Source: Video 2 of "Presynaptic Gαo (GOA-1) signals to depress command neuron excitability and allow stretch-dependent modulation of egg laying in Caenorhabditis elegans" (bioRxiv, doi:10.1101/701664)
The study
The authors alter signalling by the inhibitory G protein Gαo (gene goa-1) in C. elegans hermaphrodites, and record calcium in egg-laying circuit cells, membrane potential and egg-laying behaviour. The HSNs are command neurons that synapse onto the vulval muscles.

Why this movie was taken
It is one of a set comparing HSN calcium across genotypes. It shows one freely behaving adult goa-1(n1134) mutant (partial loss of function), about 24 h after late L4, between a coverslip and agar. GCaMP5 (calcium-sensitive) and mCherry (reference) are expressed in HSN from the nlp-3 promoter. Colour is the GCaMP5:mCherry ratio, blue low to red high, with a colour bar at right, over a grey image of the worm. Head left, tail right. A title card opens the file. Confocal, recorded at about 20 frames per second; stage and focus were moved by hand to follow the cell, so the view may shift. No clock or scale bar is visible in the frames supplied; playback speed is not stated.

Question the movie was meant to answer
Does HSN calcium change over time in this mutant, where and how often, and how does it relate to what the animal does?

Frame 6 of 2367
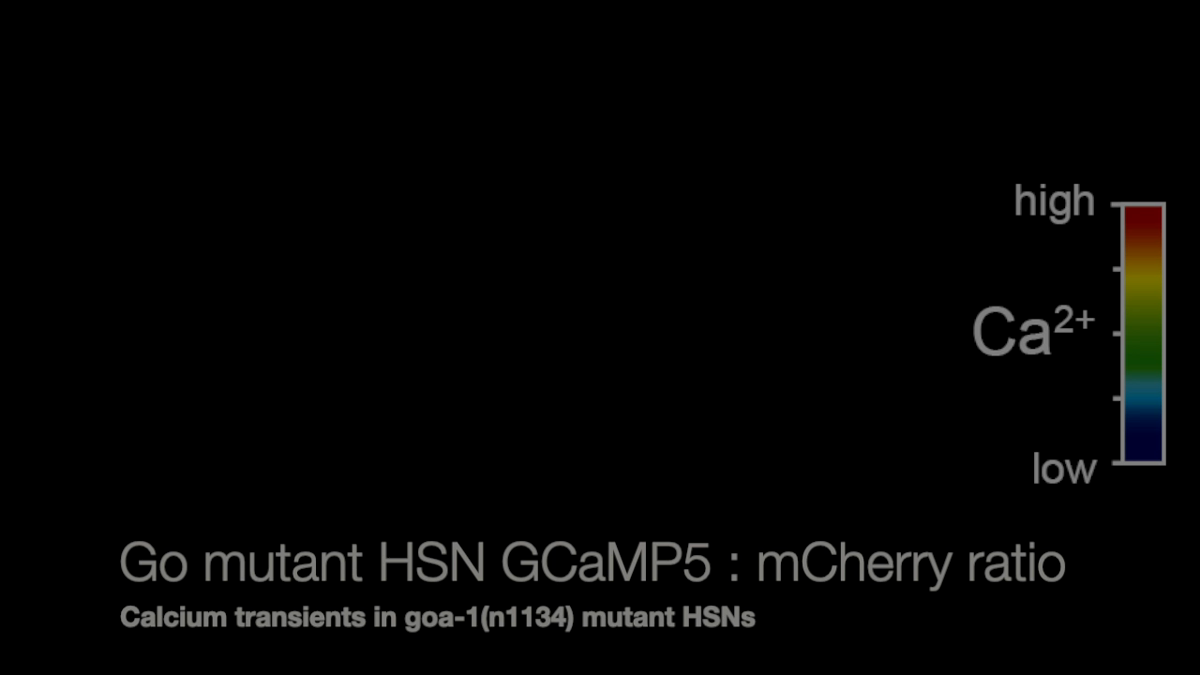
The HSNs are a pair of motor neurons whose cell bodies lie near the mid-body vulva. Each sends an axon along the ventral side, makes synapses on the vulval muscles and VC neurons, and continues toward the head. From other work, the HSNs release serotonin and NLP-3 neuropeptides that make the vulval muscles more excitable, so rhythmic activity coupled to locomotion can become contractions strong enough to expel eggs. In wild-type adults, egg laying comes in active states of a few minutes separated by roughly 20 minutes of quiet, and HSN calcium transients cluster into bursts around the active states.

Gαo normally restrains this circuit, opposing Gαq signalling and transmitter release, and in HSN probably also lowering electrical excitability. The n1134 allele weakens that brake without removing it, so the test is whether HSN fires more often or loses its quiet periods. Because mCherry ignores calcium, a rise in the GCaMP5:mCherry ratio reports calcium entry during HSN activity rather than the cell moving or drifting out of focus.

The state of HSN is not yet known: only the title card and ratio scale are showing, with no worm in view. The card's "calcium transients" is the authors' label, still to be checked against the neuron itself.

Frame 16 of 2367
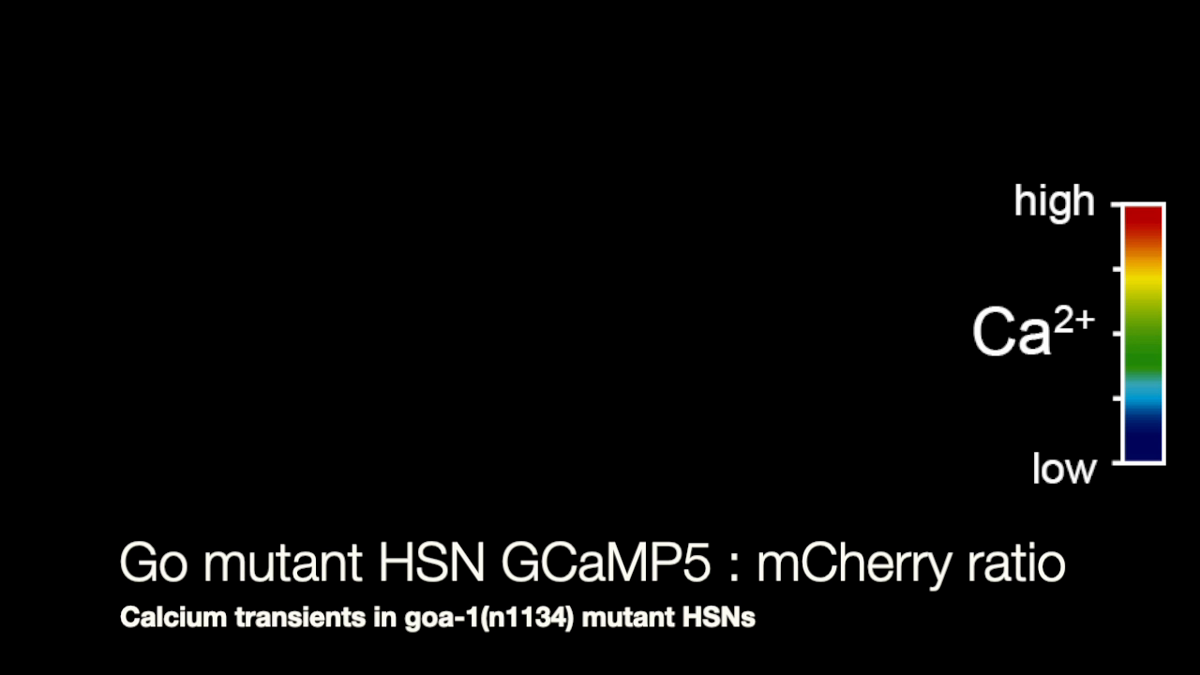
HSN has still not come into view, so this interval says nothing about its calcium or the animal's behaviour; only the title card and its ratio scale have faded up to full brightness, which is not a biological signal.

The scale does set a limit on what can be read later. It runs only from low to high, without numbers, so this movie can show HSN calcium rising and falling relative to its own baseline, but not its absolute concentration or, by itself, whether the mutant's resting level is above wild type. That matters because weakened Gαo could act in two ways: HSN might fire discrete transients more often, or hold a raised calcium level between them. The timing and spacing of transients, and whether the ratio returns to low between them, will be the more informative evidence once the neuron appears.

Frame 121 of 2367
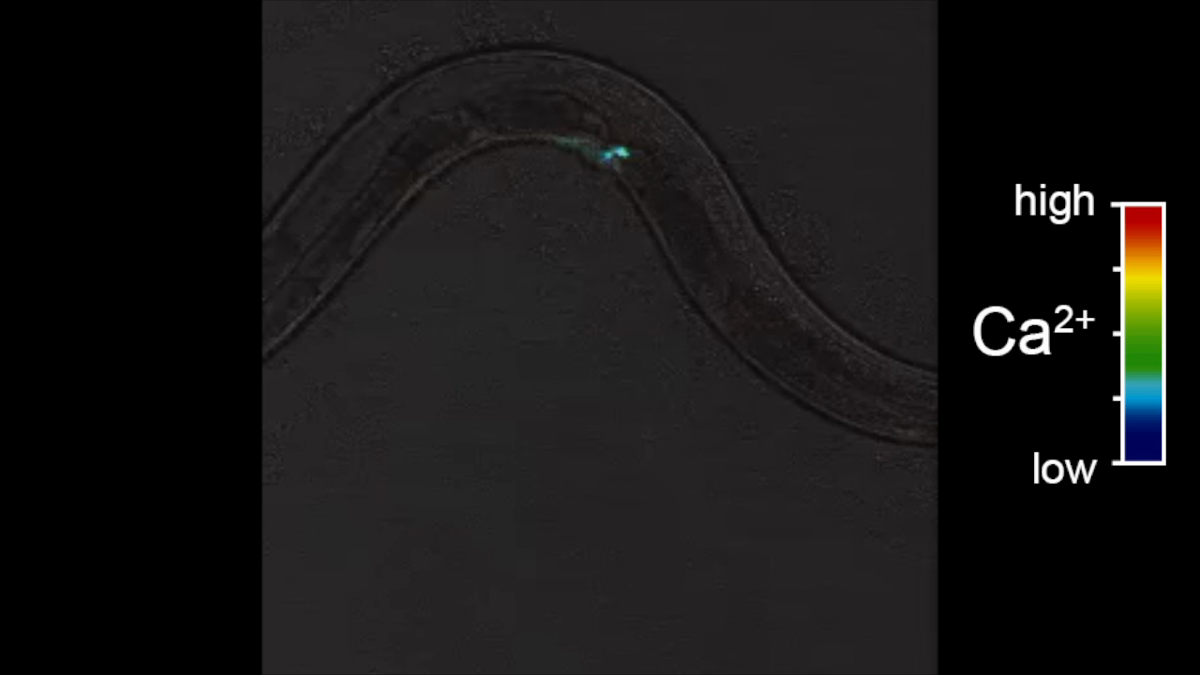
HSN is now in view and carries a moderate calcium level, clearly above the bottom of the scale but well below its top. The ratio is in the lower-middle part of the scale at the bright spot on the ventral side of mid-body, probably the soma and synaptic region by the vulva, and is similar in a fainter process running toward the head, as the HSN axon should. With only one time point this could be resting calcium or the start or tail of a transient, so it cannot yet show whether weakened Gαo raises the baseline.

The animal holds a deep body bend with the vulval region on the inside, so the ventral body wall muscles there are probably contracted. In other work, vulval muscle activity is phased with such bends. No laid egg is visible, and no clear row of eggs can be made out inside; few retained eggs would fit the early laying known in goa-1 mutants, but the worm image is too dim to judge.

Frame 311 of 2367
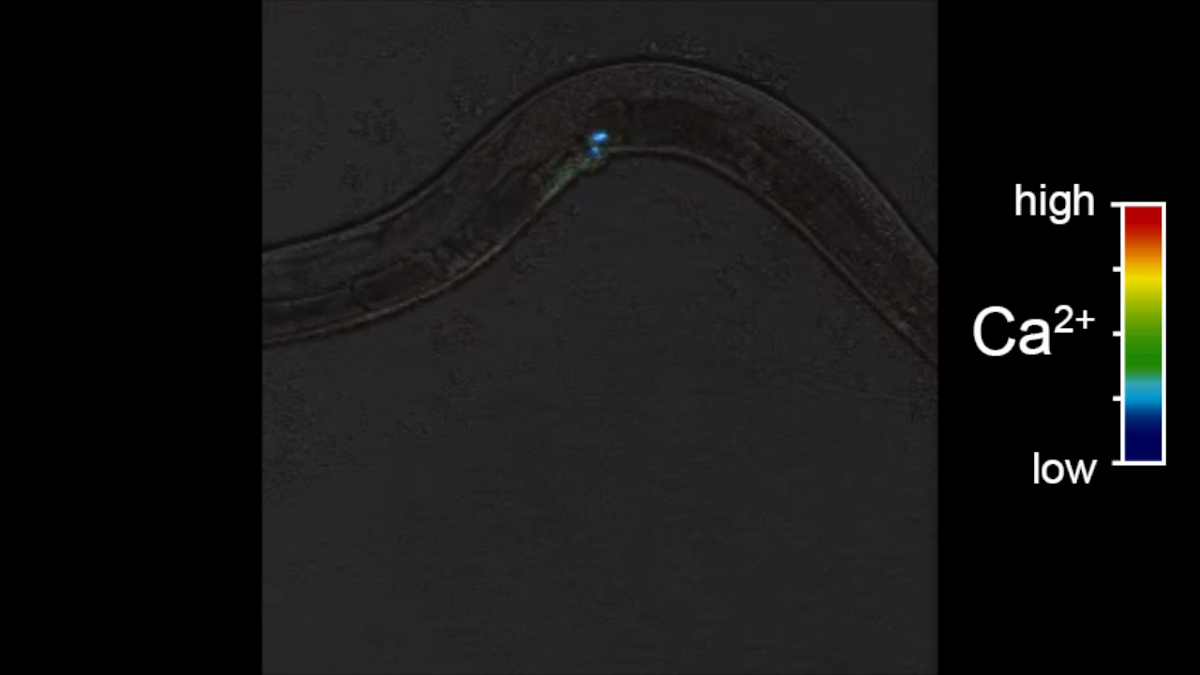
HSN calcium falls to a lower level and stays there, so this mutant neuron can go quiet between bouts of activity. The soma holds its moderate ratio until about frame 161, then drops within roughly 15 frames, together with the adjacent presumed vulval synaptic region, and both stay near the low end of the scale. Frame 121 was therefore above this animal's quiet level, probably the tail of a transient whose peak came before the recording starts. Calcium is presumably being pumped and buffered away after firing stopped, with GCaMP5 unbinding adding some lag. The axon toward the head still reads somewhat higher, but it is so dim that background could distort its ratio.

The animal crawls forward until about frame 165, pauses for roughly 100 frames, and then crawls forward again, the ventral bend passing from just headward of HSN to just tailward. Calcium falls as the first crawl ends, but it does not return when crawling resumes. The vulval region passes through a ventral bend without an HSN rise, so bending alone does not trigger one here. No egg is laid in view.

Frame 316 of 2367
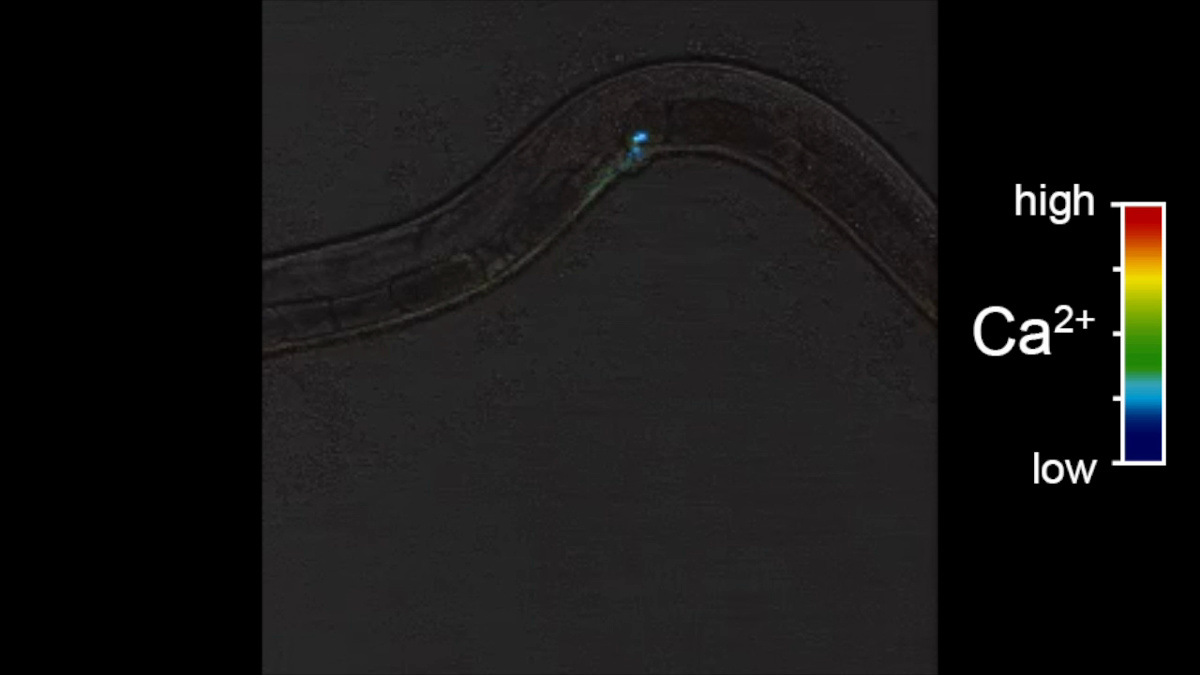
HSN stays quiet over these five frames. The ratio remains near the low end of the scale at both the bright spot farther from the ventral surface, probably the soma, and the one beside the vulva, probably the synaptic region. Their small differences are no larger than flicker. With both compartments low, there is no sign of a new transient starting at the synapses before reaching the soma. This extends the quiet period slightly but cannot set the interval between transients.

The axon toward the head looks sharper but still reads mid-scale. A real soma-axon calcium difference is possible, but background still seems more likely, because a faint, higher-ratio tint also follows the ventral body edge tailward, where HSN sends no axon.

The body bend keeps almost the same position relative to HSN, so the worm's displacement in view need not mean crawling. No egg emerges.

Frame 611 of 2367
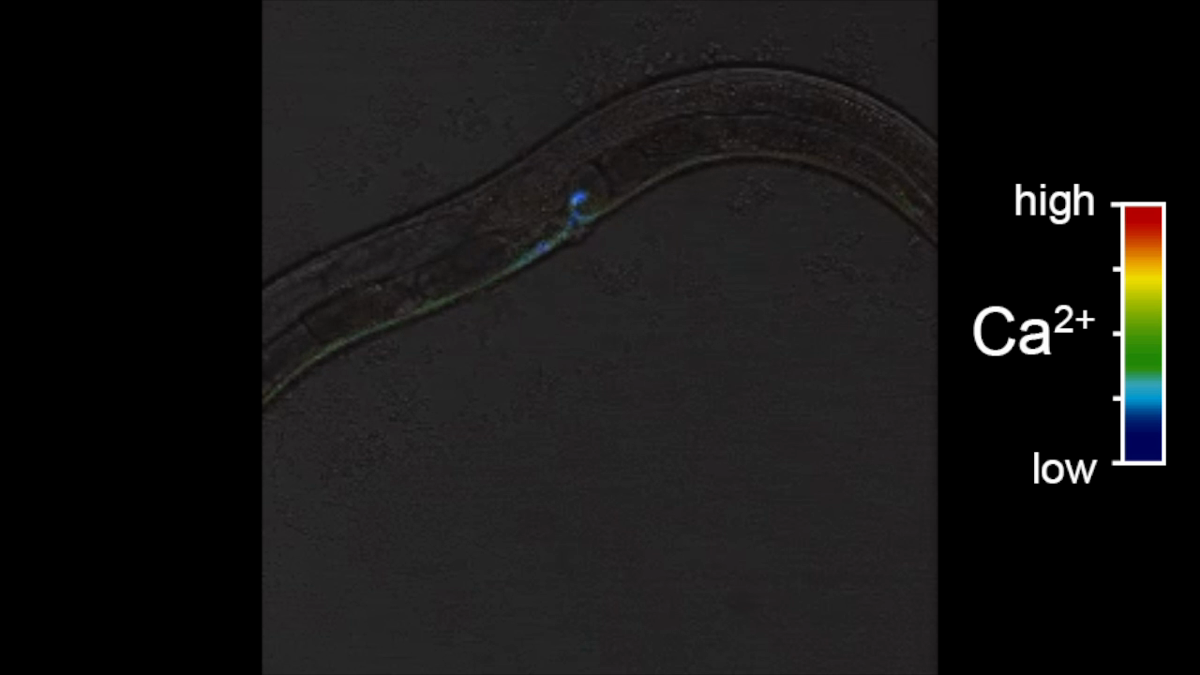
HSN calcium drifts down further rather than starting a new transient. The ratio at the soma and the adjacent presumed synaptic region falls gradually, mostly between frames 414 and 513, then stays near the low end. The earlier "low" level was therefore not yet the floor. Probably HSN is not firing and residual calcium is still being cleared, though changing focus could contribute. Even with Gαo weakened, this neuron has a sustained quiet period.

The axon just headward of the vulva now shows low-ratio patches as it comes into better view. This supports background as the cause of its earlier mid-scale reading; farther headward, the faint process still reads higher.

The ventral bend hardly moves relative to HSN at first, then passes tailward and the vulval region straightens, consistent with slow forward crawling. HSN stays low throughout this change in posture. A rounded outline beside the soma may be an egg in the uterus, but none is laid in these frames.

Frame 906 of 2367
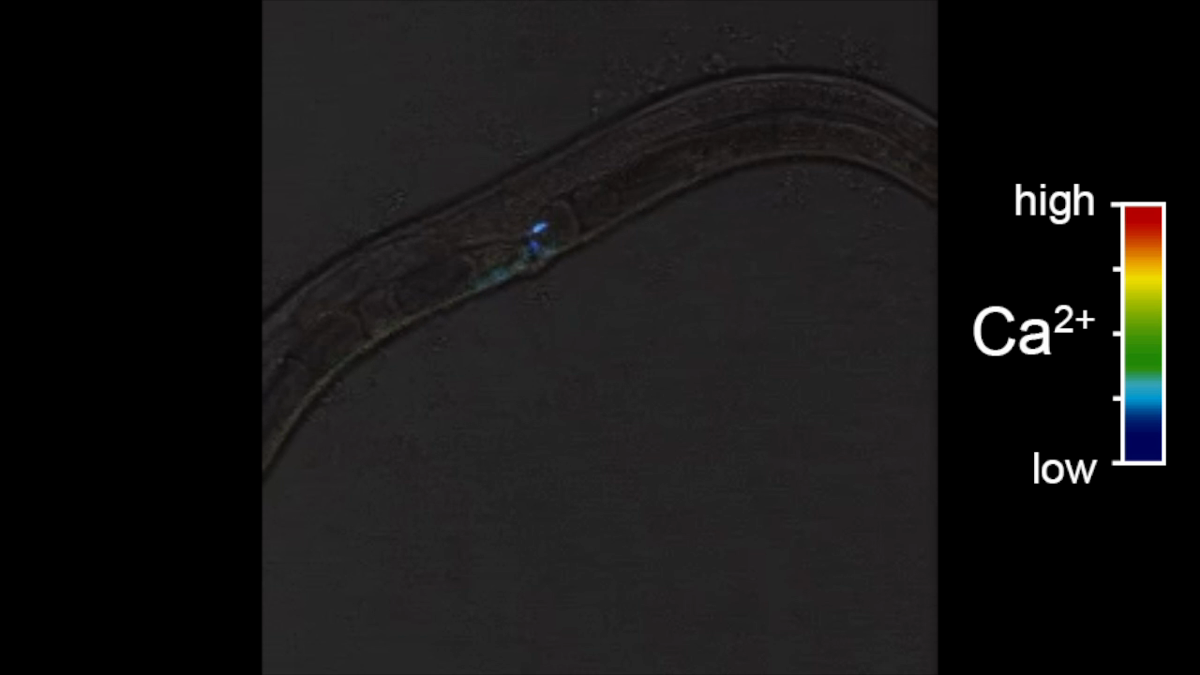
HSN stays quiet through this whole interval. The ratio remains near the low end of the scale in both the soma and the presumed synaptic region by the vulva, with no transient in the sampled frames. The soma looks brighter later, but its ratio barely changes, so focus is the likelier cause. Reduced Gαo therefore does not keep this neuron firing continuously; remaining Gαo and other brakes, such as potassium conductances, could be holding it below threshold.

The axon reads lower well headward of the vulva around frames 660 to 709, when it is clearest, and higher again as it fades, further supporting background as the source of its apparent calcium.

The animal nearly pauses, then moves forward between frames 857 and 906, with the ventral bend passing tailward and another appearing headward of HSN. HSN does not respond to this restart. Rounded outlines on both sides of the vulva are probably retained eggs, so an empty uterus need not explain the quiet; none is laid in view.

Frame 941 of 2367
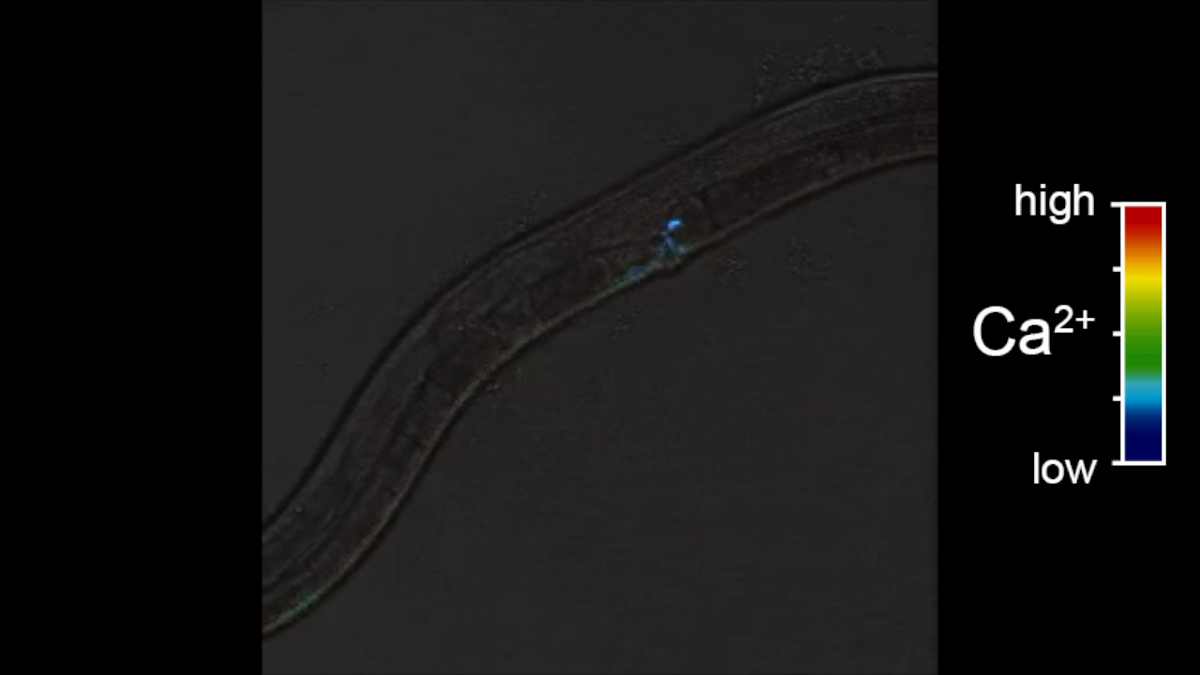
HSN stays quiet apart from a brief, slight lightening of its soma. The soma's ratio steps up between frames 912 and 918, stays a little higher for about 20 frames, and is back at its earlier low level by about frame 937. The presumed synaptic region by the vulva does not follow it clearly. A brief depolarization that opened a few calcium channels could do this, but a focus change is more likely, since a small soma rise without a matching synaptic change is weak evidence for firing. No transient develops from it in this interval.

The axon just headward of the vulva keeps its low-ratio patch, with a faint mid-scale stretch beyond it that is still hard to separate from background.

The ventral bends on either side of HSN keep nearly the same positions relative to it, so the animal has made little forward progress. The rounded outlines, probably eggs, remain inside beside the vulva and none is laid in view.

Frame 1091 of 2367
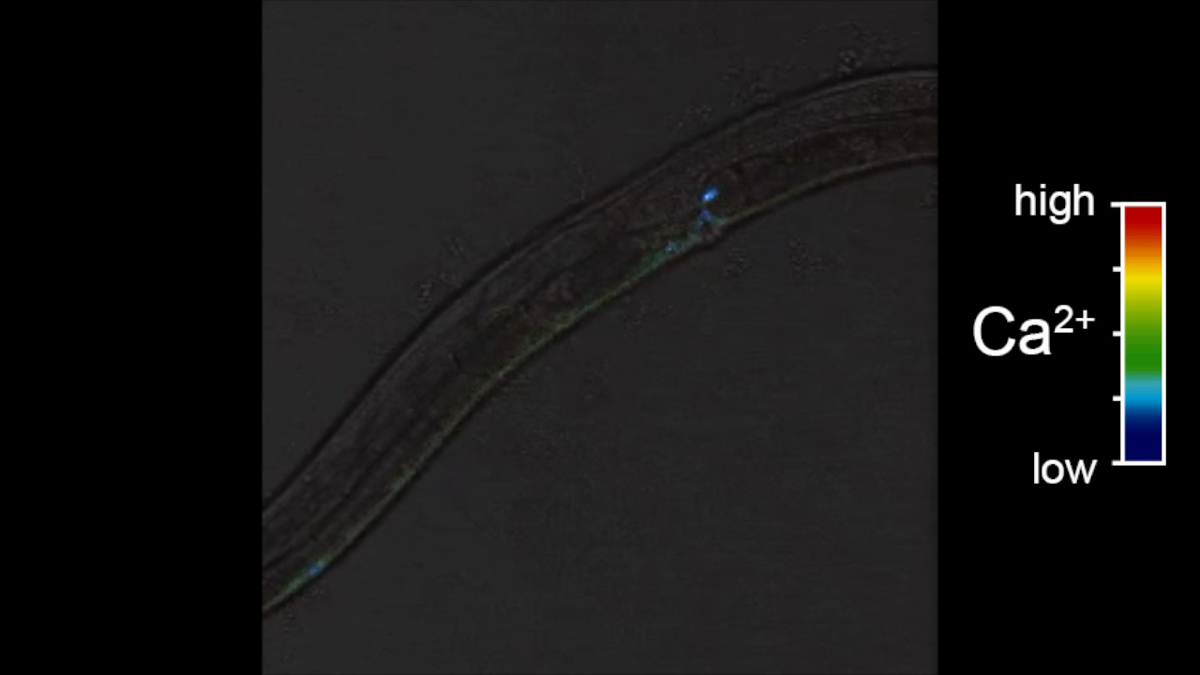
HSN remains quiet, and nothing follows the brief soma lightening seen near frame 917. Both soma and presumed synaptic region by the vulva stay near the low end of the ratio scale through frame 1091. That earlier flicker was therefore probably a focus effect or at most a small subthreshold depolarization. This silence is still compatible with weakened Gαo making HSN more excitable, since the neuron may need a trigger, such as feedback from vulval muscle stretch, to start a burst.

Far headward, a patch along the ventral process changes from mid-scale to low ratio as it brightens. This again suggests that background inflates the ratio where the axon is faint, including the mid-scale stretch nearer the vulva.

The body bend headward of the vulva relaxes without clearly travelling along the body, while the animal slides slowly backward by roughly half its body width. HSN does not respond, and no egg is laid in view.

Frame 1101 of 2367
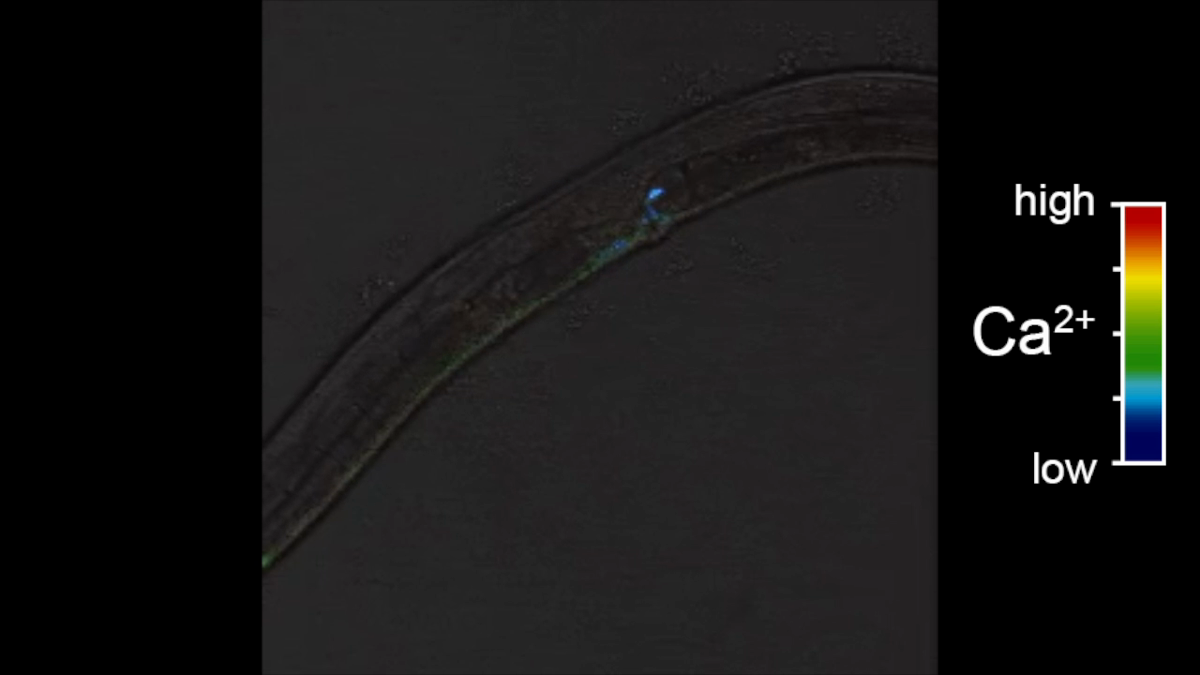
HSN stays quiet over these ten frames. Soma and presumed synaptic region by the vulva both remain near the low end of the ratio scale, and the slight lightening of the soma is within flicker. The axon swelling just headward of the vulva shows a somewhat larger low-ratio patch as it brightens, with no rise spreading along the process, so there is no sign of calcium entering first at the synapses.

The animal is essentially paused. Its bends keep their shape, and debris on the agar holds its place beside the body, so the displacement in view is the stage being moved rather than crawling. HSN silence during a pause adds to its silence during forward movement: neither state is accompanied by a transient here. At about 20 frames per second this is only around half a second if played in real time, so it barely lengthens the quiet period. The probable egg tailward of the soma remains inside, and none is laid.

